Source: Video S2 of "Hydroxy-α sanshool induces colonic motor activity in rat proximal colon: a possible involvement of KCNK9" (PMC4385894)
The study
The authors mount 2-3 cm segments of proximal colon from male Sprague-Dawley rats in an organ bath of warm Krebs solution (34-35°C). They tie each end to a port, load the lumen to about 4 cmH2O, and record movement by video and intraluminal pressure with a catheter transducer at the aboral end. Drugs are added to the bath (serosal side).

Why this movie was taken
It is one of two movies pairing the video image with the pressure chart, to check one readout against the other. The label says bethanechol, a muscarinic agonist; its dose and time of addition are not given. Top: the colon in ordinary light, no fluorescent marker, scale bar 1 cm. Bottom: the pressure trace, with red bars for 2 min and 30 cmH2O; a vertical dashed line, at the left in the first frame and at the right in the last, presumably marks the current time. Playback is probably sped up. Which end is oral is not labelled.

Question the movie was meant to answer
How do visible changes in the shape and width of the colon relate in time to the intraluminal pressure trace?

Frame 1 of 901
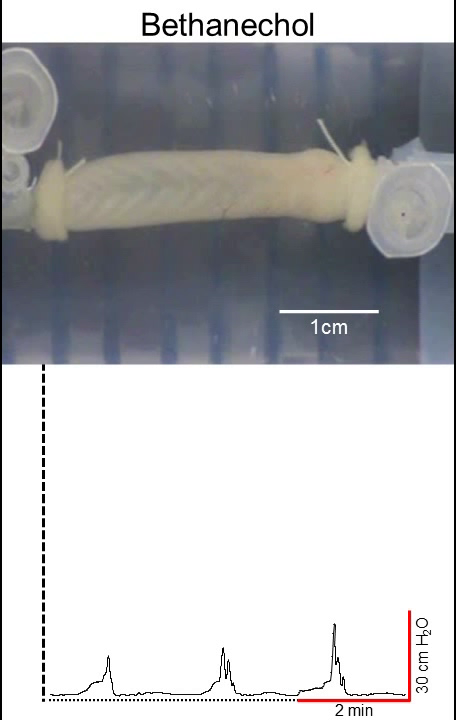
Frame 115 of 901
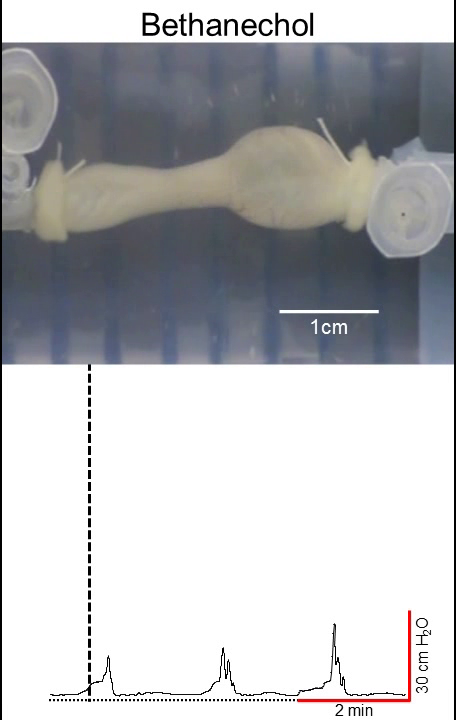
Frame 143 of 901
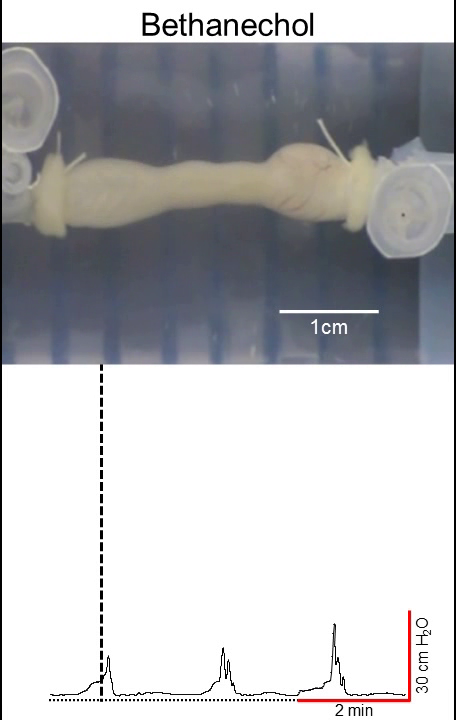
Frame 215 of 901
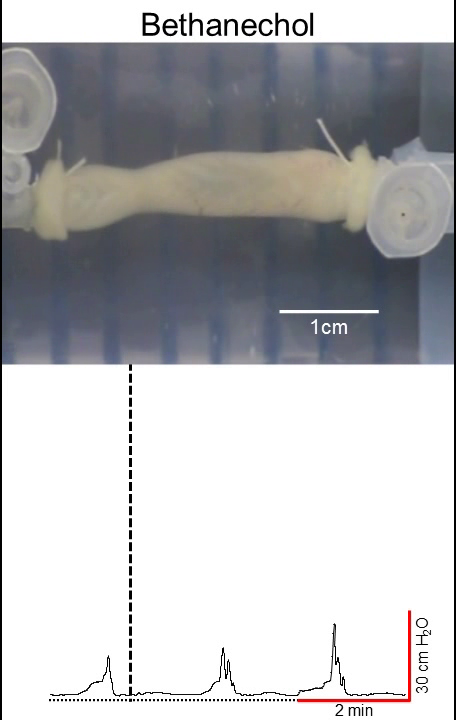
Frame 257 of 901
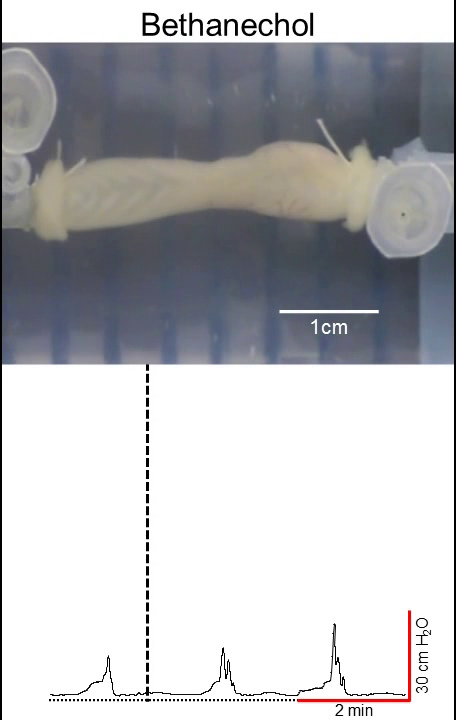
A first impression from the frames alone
Strong waves start full and weak waves start empty. Seen: waves one, three and five cross to the aboral tie. Waves two and four fade, wave two about 7 mm short of the tie and wave four at about mid-segment. Outline volume at the start was about 1.2, 1.7 and 1.75 ml for the strong waves and about 0.8 ml for both weak ones. The peaks of about 13, 16 and 24 cmH2O rank with starting volume. Known: stretch excites gut muscle and its reflexes. Inference: an emptying-refilling cycle may decide whether a paced contraction becomes propulsive, giving large peaks at about half the contraction rate. Wave strength alternates with both volume and time since the last strong wave, so refractoriness or lingering nitrergic inhibition is confounded with filling. Only five waves are available and the timing of the fifth is doubtful.

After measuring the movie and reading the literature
Fuller gut segment expels; half-empty one does not
In one piece of rat colon given bethanechol, the three contraction waves that started from a fuller tube pushed fluid out and the two that started half-empty did not, but the untreated recording gives no sign that fullness decides how far a wave travels.

The bethanechol movie shows five contraction waves running left to right. I outlined the colon in every decoded frame and estimated volume. All three strong waves start fuller (1.15, 1.59, 1.64 ml) than both weak ones (0.75, 0.76 ml), at every segmentation threshold tried. That much of the first reader's observation is real, in five waves from one segment.

Calling two waves weak is misleading. All five narrow the oral half to 42-45 px, about 4.2-4.5 mm. All three strong waves end at 0.65-0.68 ml, so the amount expelled is starting volume minus a constant. A wave starting at 0.75 ml has little to expel. Wave two's neck travels about as far as the strong waves' deepest constriction; only wave four dies midway. Speed is a real difference that emptying alone does not explain: 0.36-0.45 against 0.86-1.03 mm/s. The pressure ranking rests on three peaks, and the third lies about 19 s ahead of its event in the video.

Cause is untested. Volume was not controlled, inflow was not measured and nerves were not blocked. The only available test goes against filling as a general rule: in the untreated segment six waves show no relation between starting volume and reach; one of the two that cross starts at 1.58 ml, while three of the four fullest stop short. Recovery time is also confounded, since weak waves follow gaps of about 49-52 s and strong ones 79-95 s.

Three abrupt refills are seen, two of them before strong waves; the last comes with no weak wave before it, so alternation fails in the final cycle. Pixel change at those moments is confined to the colon, which argues against a splice.

The most likely account is a known cycle: rat long-distance contractions empty the colon, hold it contracted, then end in sudden relaxation with backflow. Two oral waves arrived here before that release. This identification is inference and imperfect: only one of three refills clearly spreads aboral to oral, one shows a pressure rise, and these waves are slower than published ones. The sanshool movie shows a gradual refill and no weak wave.

The source paper notes that small contractions may leave no pressure peak and that relaxation precedes strong ones, but I found no volume per wave. Rabbit colon already shows greater dilation before propagating contractions, and mouse colon turns weak contractions into long-distance ones when distended. What is left is a small single-tissue example of a known relation.

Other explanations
1. Stretch gates propulsion (first reader's reading), 0.2 as main cause. For: weak waves run at half speed and wave 4 stops midway, which emptying alone does not explain; published in rabbit and mouse. Against: control shows no volume-reach link; refill precedes wave 3 by about 15 s but wave 5 by about 42 s, and no wave follows the last refill by frame 901, 19 s later.
2. Recovery time or lingering inhibition, 0.1, fully confounded with filling: onset intervals at x=130 are 112, 180, 118, 216 frames (about 49, 79, 52, 95 s), so 2 of 2 weak waves follow short gaps and 2 of 2 measurable strong ones long gaps. Waves are not evenly paced. In control, intervals do not show that longer gaps give longer reach (rho -0.76, n=5, p=0.13).
3. Operator or perfusion refilling, 0.07: inflow cannot be seen; no hand or tube movement in the frames viewed.
4. Outline artefact (flattening, rotation, wall counted as lumen), 0.03 for the ranking; absolute millilitres overestimate lumen.

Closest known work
Nearest: PMC3997013 (passages opened), rabbit distal colon: dilation before propagating contractions 2.7 +/- 1.4 mm, before non-propagating 1.6 +/- 1.2 mm (P<0.0001). Same relation, tested; closed preparation, no bethanechol. PMC3618275 (passages opened), rat whole colon: LDC empties, then sudden relaxation and backflow; infusion induces LDCs, and with lidocaine plus bethanechol only sometimes did. Same cycle; no per-wave volume in the passages read. PMC7040375 (passages opened), mouse: raising outflow pressure turns weak contractions into LDCs, amplitude 3.7 to 8.3 cmH2O; sometimes only every 3rd or 5th proximal event triggers an LDC. PMC10703907, mouse small intestine, volume, pressure and discharge together. PMC5307310, rabbit: slow shallow contractions give little pressure. Left as new: only the per-wave volumes in this one bethanechol segment, with 2 of 2 non-expelling waves falling in the emptied state at half speed and equal oral constriction.

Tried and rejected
Splice or dropped frames at refills: change confined to colon. Threshold dependence: ranking stable. First control mask had holes; redone with outer outline. Global-minimum neck tracking and per-column fits for waves 2 and 4 were misled by residual aboral contraction, so oral-half minima and front fits were used. S3 volumes have mask dropouts; only timing and rough size used. A search for strong-weak alternation in colon found no direct match. Not tried: local diameter ahead of each control front, which might reveal a stretch effect that whole-segment volume hides.

